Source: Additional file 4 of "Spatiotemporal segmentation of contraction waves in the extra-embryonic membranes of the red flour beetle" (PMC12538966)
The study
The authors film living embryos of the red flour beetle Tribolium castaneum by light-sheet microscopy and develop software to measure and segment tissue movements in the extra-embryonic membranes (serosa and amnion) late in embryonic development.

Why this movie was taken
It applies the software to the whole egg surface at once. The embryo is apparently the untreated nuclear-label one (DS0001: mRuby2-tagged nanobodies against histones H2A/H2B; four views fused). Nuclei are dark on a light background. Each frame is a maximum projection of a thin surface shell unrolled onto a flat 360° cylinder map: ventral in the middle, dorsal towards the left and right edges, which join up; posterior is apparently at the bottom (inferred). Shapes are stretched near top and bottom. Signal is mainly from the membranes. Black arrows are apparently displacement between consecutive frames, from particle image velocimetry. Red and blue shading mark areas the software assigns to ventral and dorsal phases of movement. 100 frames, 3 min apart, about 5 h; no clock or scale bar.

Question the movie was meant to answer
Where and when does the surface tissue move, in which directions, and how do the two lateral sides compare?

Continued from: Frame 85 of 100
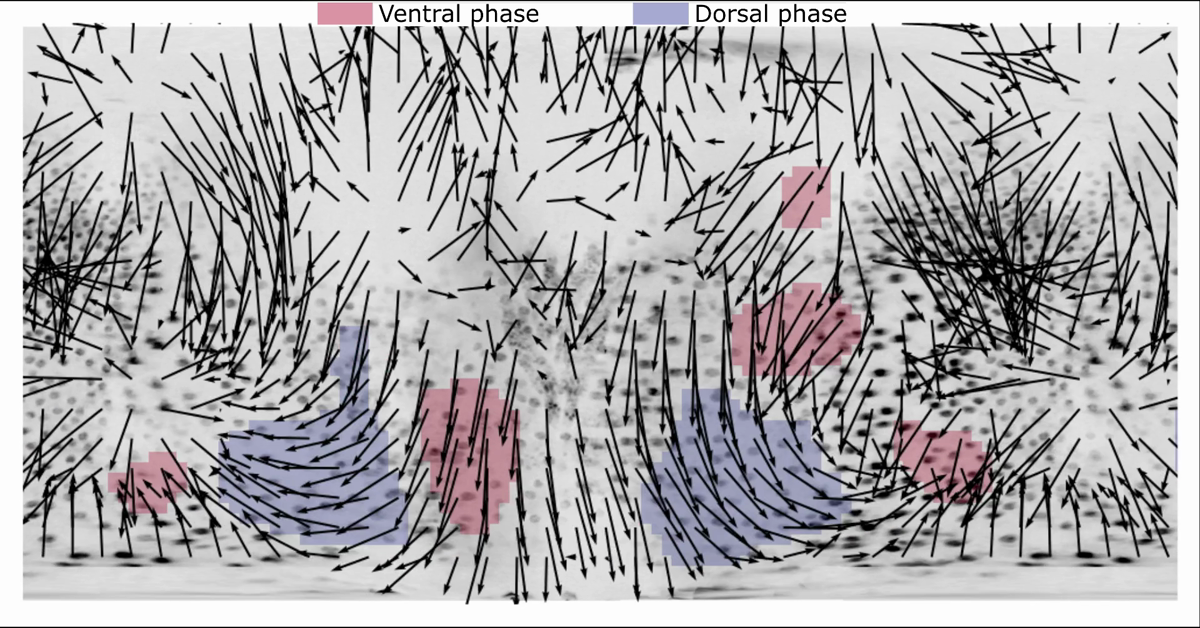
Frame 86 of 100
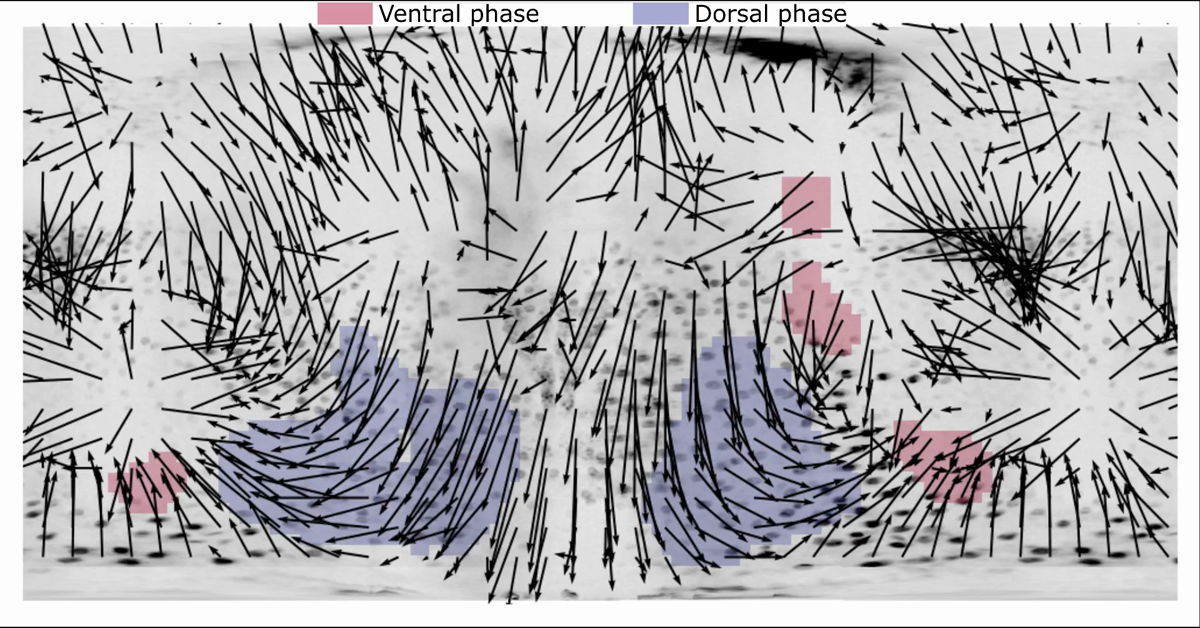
The membranes open over the head, which starts to spring free. In side views of the same embryo its tip recovers about 20 µm within three minutes while the anterior sheet is swept back in crowded folds. The dense signal surfacing near the anterior pole is this head tissue re-entering the mapped shell.

The sudden bareness of the dorsal trunk is misleading. Most of the crowded anterior-dorsal nuclei disappear from the map, leaving a narrow band and sparse, paler nuclei, yet dorsal views show the serosa still continuous there and packed with nuclei. The sheet has therefore dipped below the thin sampled shell, probably as it tightens over the yolk; it has not been internalised. Dorsal arrows here chase vanishing nuclei and cannot measure speed.

The contracting sheet keeps drawing tissue around the egg. Both posterior flanks curve dorsally over larger areas, the ventral membrane still slides toward the posterior pole, and posterior-dorsal tissue moves anteriorly. The left anterior flank's ventral drift shrinks, so the sides are becoming more alike.

The V fades further in the map although the legs remain in place in ventral views, so this is again a change in depth.

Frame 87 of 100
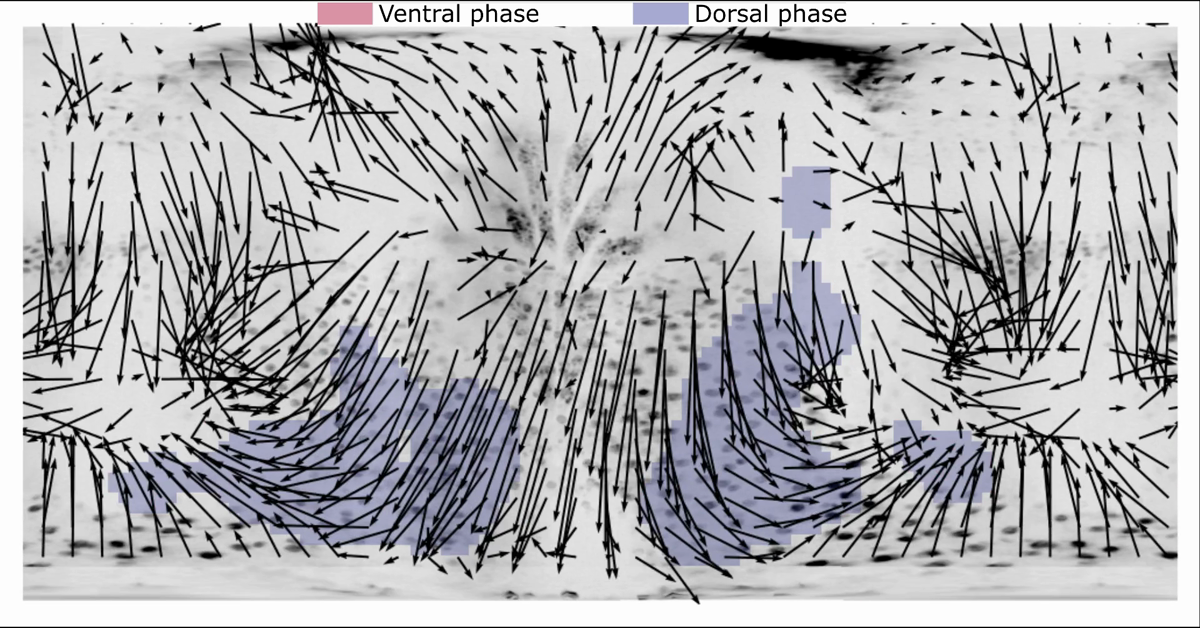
The embryo's head and thorax come free as the serosa clears them. Densely packed small nuclei, split by pale streaks fanning anteriorly, now stand where there was only a faint haze three minutes ago. These are the legs, just ahead of the retreating membrane. In ventral views of the same embryo the mouthparts and legs jump forward about 20 µm in this step, so the squeezed embryo is recoiling into the space the membranes leave. The anterior arrows radiating from this tissue partly reflect that real movement and partly its sudden appearance in the shell.

Dorsally, the pale nuclei behind the narrow band have mostly gone from the map. The band is the crowded anterior margin of the serosa; behind it the sheet still covers the dorsal trunk, lying lower, so this loss marks a dip and not sinking. The band stays at about the same axial level in this step, so the long posterior arrows across it overstate motion.

Ventral membrane keeps streaming posteriorly and turning dorsally around both flanks. The last ventral-phase areas, including the lagging left anterior flank, are now dorsal, so the two sides have come into step for this stroke.

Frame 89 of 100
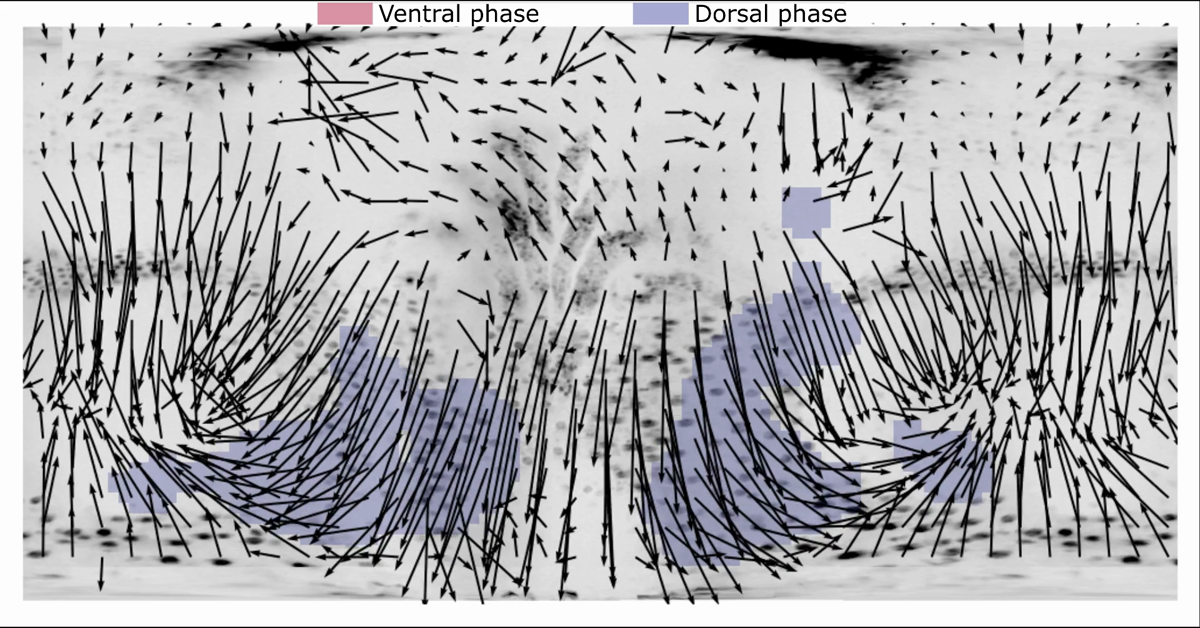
The withdrawing serosa is gathering its anterior margin into a compact rim across the dorsal surface. In six minutes the loose clusters of nuclei there sharpen into a narrow, nearly continuous band that extends farther down the flanks. In dorsal views this margin retreats about 15 µm every three minutes, less than the arrows crossing it suggest. In side views the rim stands above the surface behind it, so a margin that crowds and begins to curl, fed by lateral tissue drawn dorsally, explains the tightening; some amnion could be included, since the two membranes move together in Tribolium (PMC4786423).

Behind the rim the map is almost bare, but the serosa still covers the dorsal trunk there as a continuous sheet, sunk below the sampled shell. Convergence from anterior, posterior and both flanks becomes more orderly, although with so few nuclei to track in this shell, its speed and exact focus remain uncertain.

Ventrally, the embryo's legs become clearer as membrane continues toward the pole, and they straighten and shift anteriorly by a further 10–25 µm. The radiating anterior arrows shorten sharply as this recoil slows and tissue stops appearing in the shell. Dorsal-phase areas barely change, so both flanks remain in step.

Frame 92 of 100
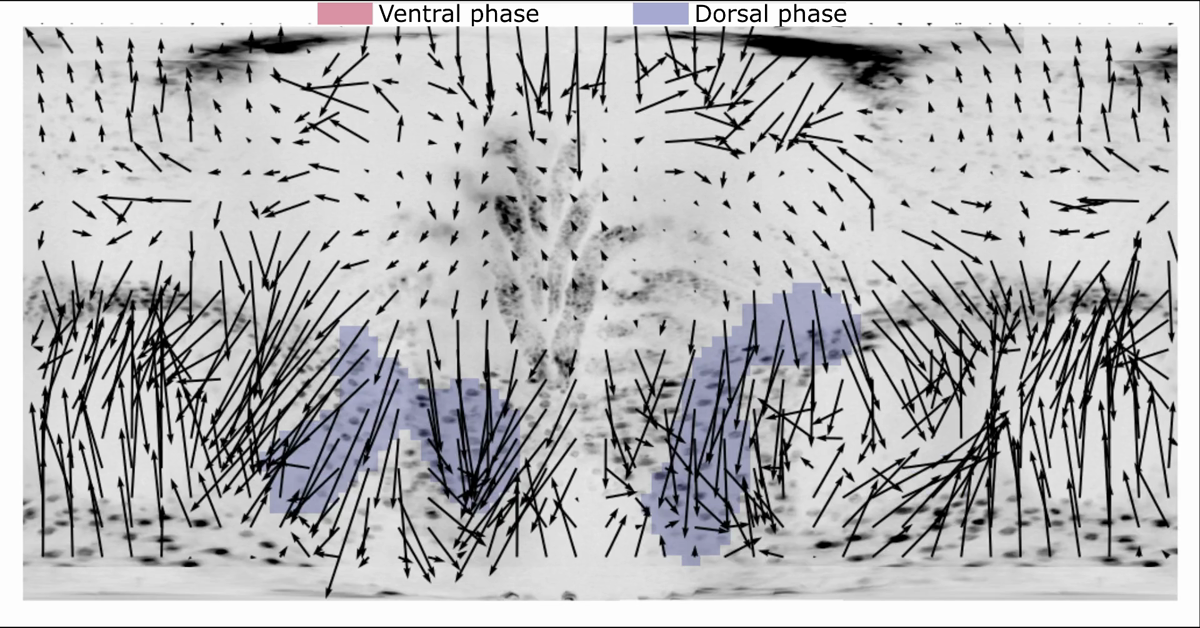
The serosa's coordinated dorsal stroke loses its uniform direction, while the sheet keeps withdrawing, more slowly. Over nine minutes the anterior rim thickens and edges posteriorly, and posterior-dorsal nuclei creep anteriorly. The map's bare area between them narrows, but side views show it is a flattened part of the dorsal surface still carrying a continuous, increasingly crowded serosa. The sheet is therefore compacting from both ends; infolding into the yolk is not seen.

Flow loses order first in the posterior ventral and flank membrane, then dorsally. Dorsal-phase areas shrink by about a third on both flanks, almost equally, and no ventral phase replaces them, so this is loss of a shared direction and not yet another reversal. Long arrows over the dorsum, including the focus that jumps toward the rim, are probably mistracked because the nuclei there lie below the sampled shell.

Ventrally, the legs sharpen and curved bands emerge beside them on the left flank, probably limb bases or body segments uncovered unevenly. The legs shift only a few micrometres farther forward, so the embryo's recoil is nearly over and the membrane is clearing an almost stationary body.

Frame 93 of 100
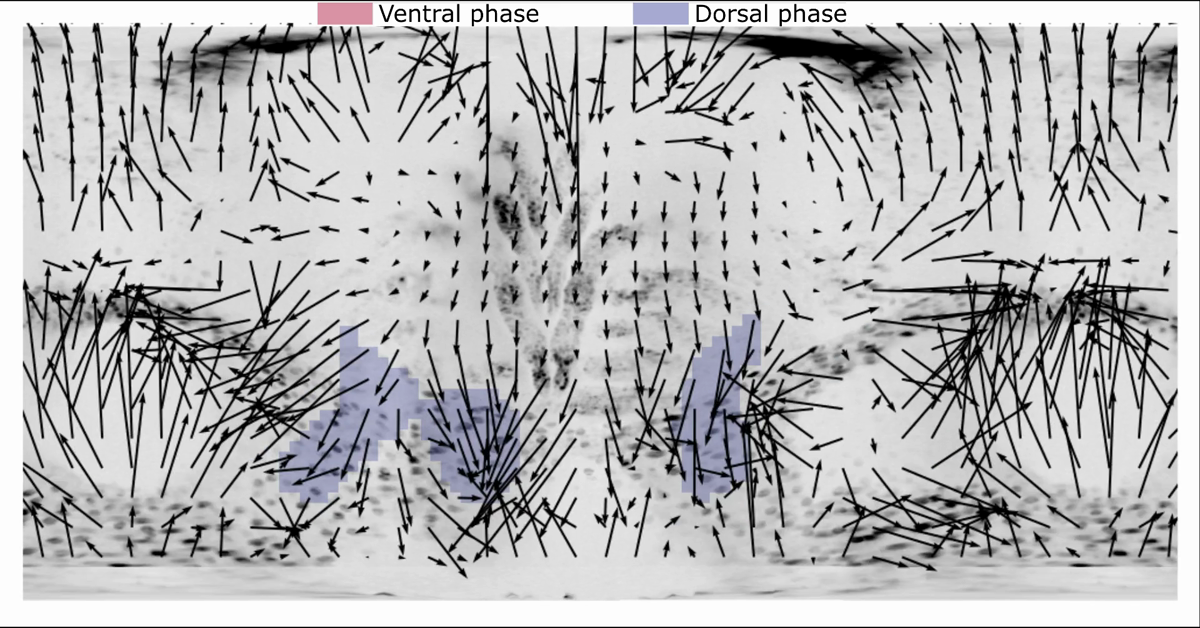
The serosa keeps compacting, and its posterior-dorsal part now changes most. Within three minutes the strip near the posterior-dorsal pole fills with many more, closely packed nuclei, and its margin reaches farther anteriorly. This is probably membrane crowding as it is drawn around the pole from the ventral side and flanks, together with sheet rising back into the sampled shell. Dorsal views show that serosa already covered this region, so the strip is not newly invaded.

The anterior rim edges posteriorly, and its recognisable nuclei on one flank do the same with little sideways movement. The long arrows sweeping along the rim, and the anterior ones across the bare dorsum, therefore do not show a real reversal.

Dorsal-phase tissue shrinks by more than half on the left flank, which loses its anterior lobe, but barely changes on the right. Nuclei are leaving the left flank at the same time, so departing membrane could explain this as well as an uneven fading of the stroke. Arrows beside the embryo now point weakly posteriorly, but its legs stay almost in place. Longer anterior arrows over the sparse anterior dorsum are probably mistracking.

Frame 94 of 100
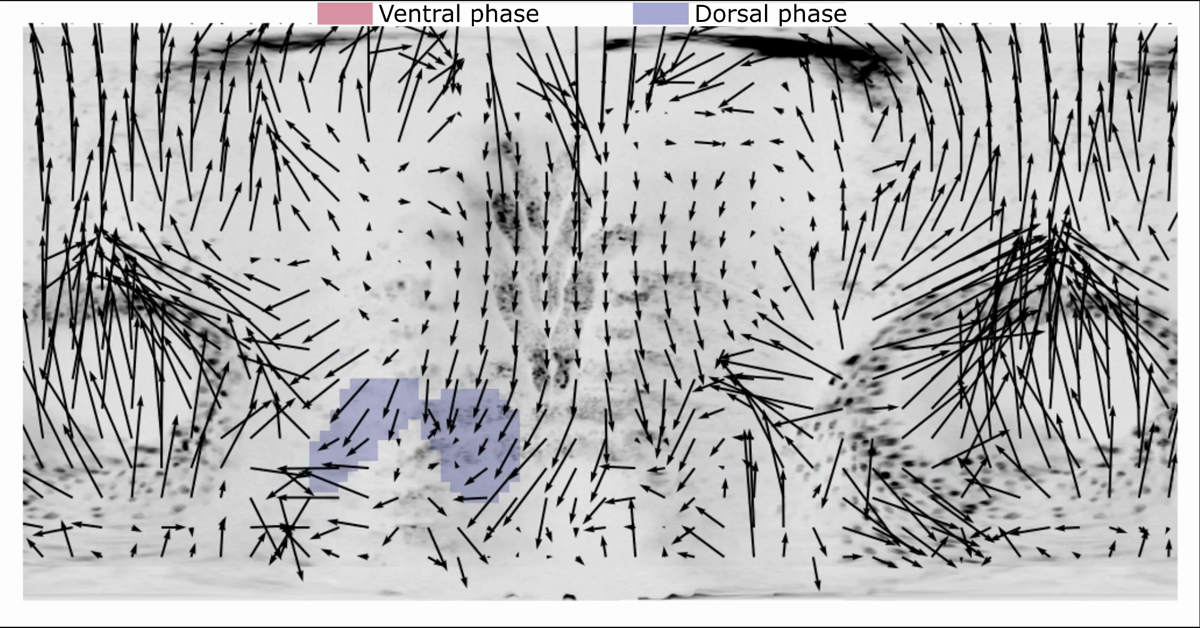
The serosa's margins are gathering into a raised ring on the back, so the sheet is compacting from the flanks as well as both ends. In three minutes the loose lateral nuclei on both sides move dorsally and join the anterior rim to the posterior band, whose front advances anteriorly as nuclei thin out of the mapped shell near the pole. This suggests tissue hauled around the pole and off the flanks. The centre looks empty only because it lies lower: dorsal views of the same embryo show it filled with closely spaced serosal nuclei, and some sheet still reaching toward the posterior pole. A margin that thickens and curls around a lower centre would look like this, and some of the ring may be amnion.

These flank movements show the stroke is still strong. Dorsal-phase tissue disappears from the left flank just as its nuclei leave, so that loss probably reflects departed membrane, not relaxation.

The anterior rim hardly moves, so the long arrows converging ahead of it are mostly mistracked. The embryo's legs stay in place ventrally.

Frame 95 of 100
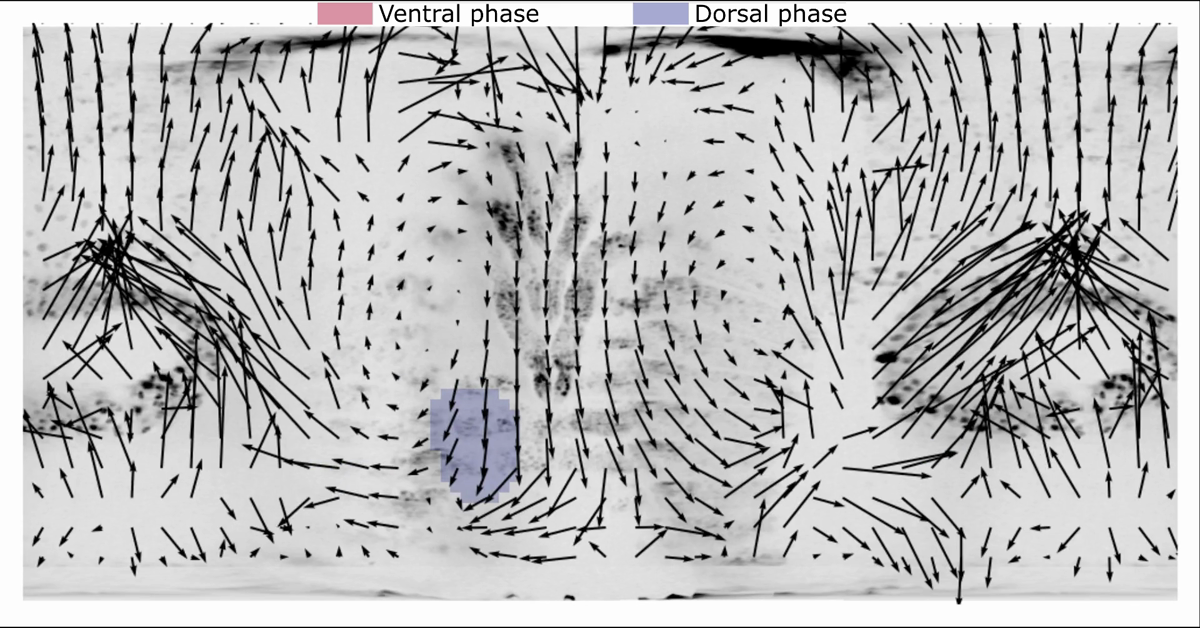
The serosa lets go of the posterior end of the embryo and contracts into a compact dorsal disk. In three minutes the loose nuclei spread toward the posterior pole and flanks leave, exposing most of the posterior surface, and dorsal views show the sheet's rear margin pulling away from the pole. Its trailing edge becomes sharp and moves well anteriorly, while its lateral corners draw dorsally. The anterior rim scarcely moves, so compaction comes mainly from behind and the sides.

The ring in the map is the disk's raised margin. Its bare centre is a lower floor still packed with serosal nuclei. In other Tribolium embryos the contracting serosa likewise curls outward at its edges into a hollow disk before it degenerates and sinks (PMC3828757). The dense clumps at one lateral corner and the rounded cluster near the opposite flank are probably membrane piling up in this folding rim; amnion may be included.

Arrows following the posterior edge agree with this advance; those converging ahead of the anterior rim remain mistracked. The remaining dorsal-phase area lies on the right ventrolateral side, where little membrane is recognisable, so it no longer offers a useful comparison of the flanks. The legs hold position while the lateral bands become clearer.

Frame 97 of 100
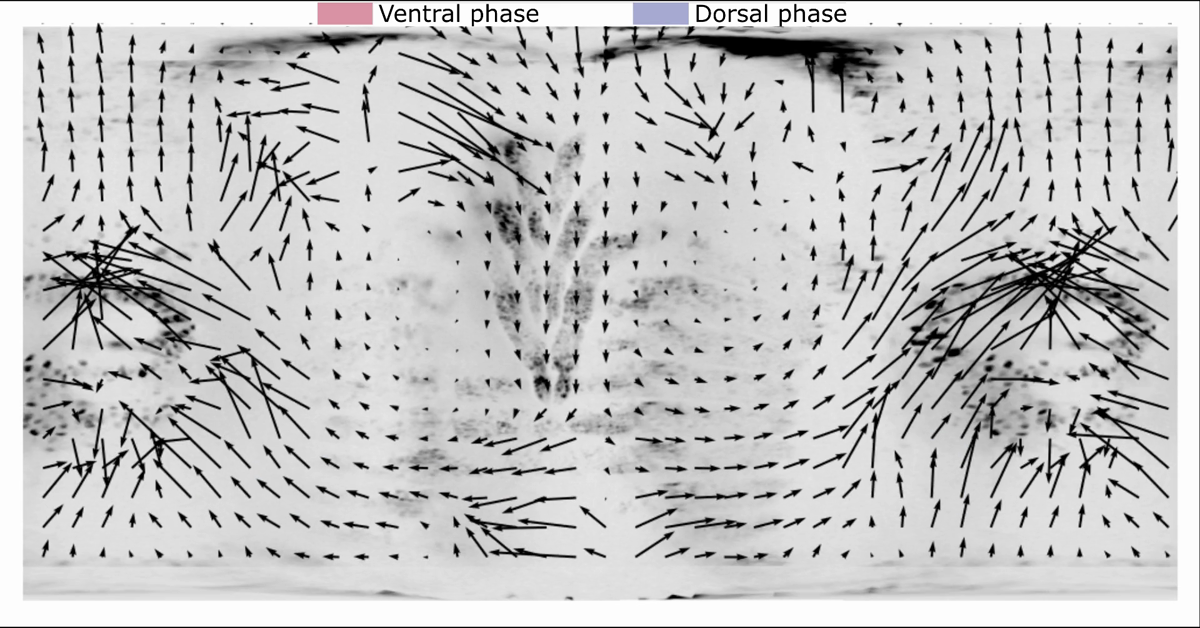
The serosa keeps contracting into a smaller dorsal disk, mainly from behind and the sides. The trailing margin advances over both three-minute steps and both lateral corners draw dorsally, while the anterior rim stays nearly put. Large, dense nuclei crowd at one corner, but the rounded cluster near the other has dispersed or left the shell, so it was probably a passing fold.

In the last three minutes a patch of smaller, paler nuclei appears behind the ring, separated from it by a bare gap in the map. In dorsal views this patch is the posterior half of the same disk, continuous with its rim and densely packed. It is therefore most likely serosa rising into the shell as the floor of the disk fills, and the gap is the part still lying low. Sparse nuclei scattered outside the disk are better candidates for amnion.

No phase is now assigned, yet short arrows on both flanks point dorsally and fairly symmetrically. In ventral views the abdomen and legs shift about 10 µm toward the posterior during these six minutes, so the embryo probably relaxes backward once its posterior end is free. That shift is not upward growth of the flanks. Arrows ahead of the rim remain mistracked.

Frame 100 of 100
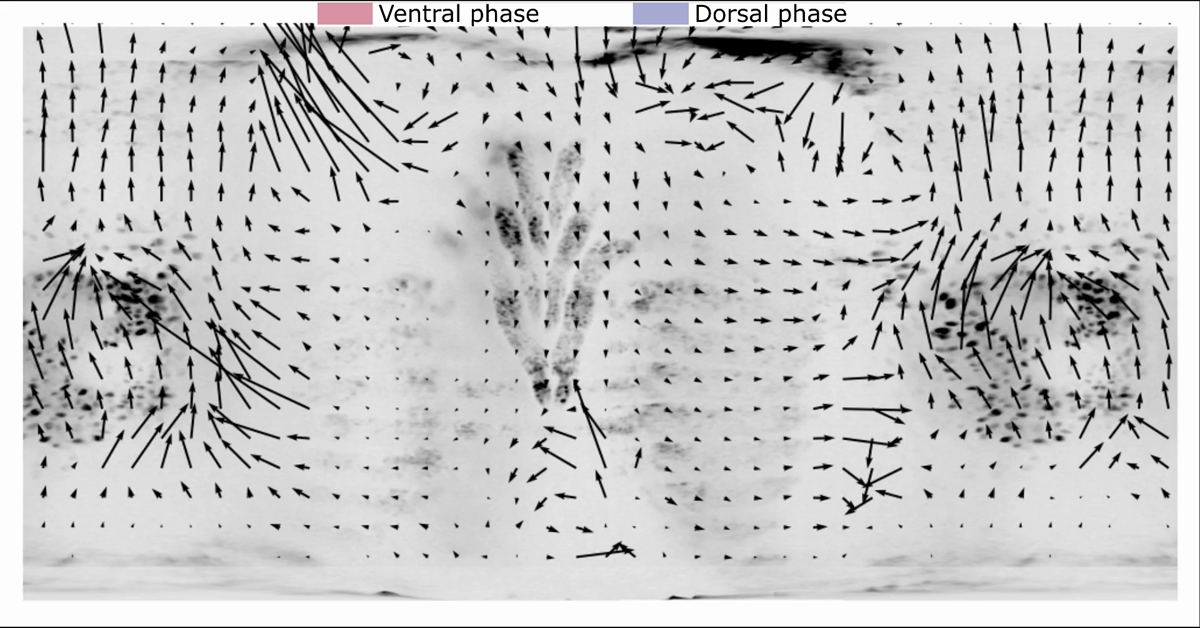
The serosa's contraction is slowing as it settles into a dense disk on the back. In the map the ring becomes two dense clusters flanking a paler centre, which draw toward the dorsal midline over six minutes while the arc between them thins. Dorsal views show one compact, nuclei-packed disk in which only an anterior pocket still lies low. The clusters are therefore the rim's higher corners, and the disk has not divided. In the last three minutes the nuclei barely shift, so anterior arrows across the patch overstate motion.

Smaller, paler nuclei fill in behind one cluster, bridging the bare gap I described; on the other side an opening remains. This fits the disk's floor rising back into the shell as it thickens. The posterior margin holds still, and the disk's area falls by less than a tenth over these nine minutes, so compaction has nearly stalled for now. Faint nuclei scattered ahead of the rim and around the disk are probably amnion trailing the serosa, as described in other embryos (PMC3828757).

Arrows over the embryo's flanks shorten, and its appendages shift only a few micrometres. The movie thus ends with the serosa gathered dorsally, not internalised, and without clear dorsal closure by the flanks.

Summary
The serosa, an epithelium enclosing yolk and embryo, pulses before it withdraws. For about 70 minutes its dorsal parts only shifted back and forth. Flank tissue then surged ventrally and posteriorly and returned dorsally, almost restoring its nuclear spacing. The second surge followed after about 50 minutes, later ones after roughly 33, 33, 26 and 22, so the pulses quickened and involved more tissue. Around 205 minutes, after four surges, the anterior end of the embryo began to be pulled back and did not recover, implying rupture, although no tear was visible. Pulses continued while membranes still over the head squeezed it inward by about 35 µm. At about 250 minutes the head sprang free and the serosa was swept off the head and thorax. The sheet then compacted along the back, left the posterior end near 275 minutes, and formed a dense disk with a raised rim, which was nearly stable by 290 minutes. The map's bare dorsal areas were mostly serosa lying below its thin shell. Serosal contraction drives withdrawal in other work (PMC4786423); nuclei alone cannot show it. Internalisation and dorsal closure were not seen. Times are recording times, six minutes below a count from frame 1.

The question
Largely answered before withdrawal. Posterior and lateral membrane moves most: ventrally and posteriorly, then dorsally, while tissue around the embryo's legs stays nearly still (frames 27–66). Both flanks share the cycle, but the right leads the left in every surge, by about three to six minutes at onset and one to three at reversal. From the second surge the left moves faster and over larger areas. On the left, reversals start posteriorly and reach the anterior part last. From frame 71, retraction runs posteriorly; by frame 85 both posterior flanks curve dorsally, and by frame 87 their phases match. Final gathering is dorsal (frames 94–100). Late arrows over nuclei-poor tissue are unreliable, so speeds and late comparisons remain unclear. This is one embryo.

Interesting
1. The right flank always leads, yet the left moves more. A contraction spreading around the egg from one side, or coupled yolk flow, could do this. I am confident of the lag, not its cause. Imaging myosin and yolk together, in several embryos, and locally inhibiting contraction would separate them.

2. Pulses persist after probable rupture, and the anterior end is drawn in stepwise without rebound. A fully sealed sheet may be unnecessary, and pulses may ratchet the membranes off the head. Persistence is well supported; ratcheting is a guess. Cutting the serosa before the expected rupture, or suppressing pulses afterwards, would test it.

3. The embryo is under load: its head is pushed back about 25 µm, springs forward when uncovered, and its abdomen shifts back about 10 µm once the posterior end is free. The recoil is clear; how much is elastic and how much muscle or fluid movement is not. Following the same steps with contraction blocked, or in embryos lacking a serosa, would show what stores the force.

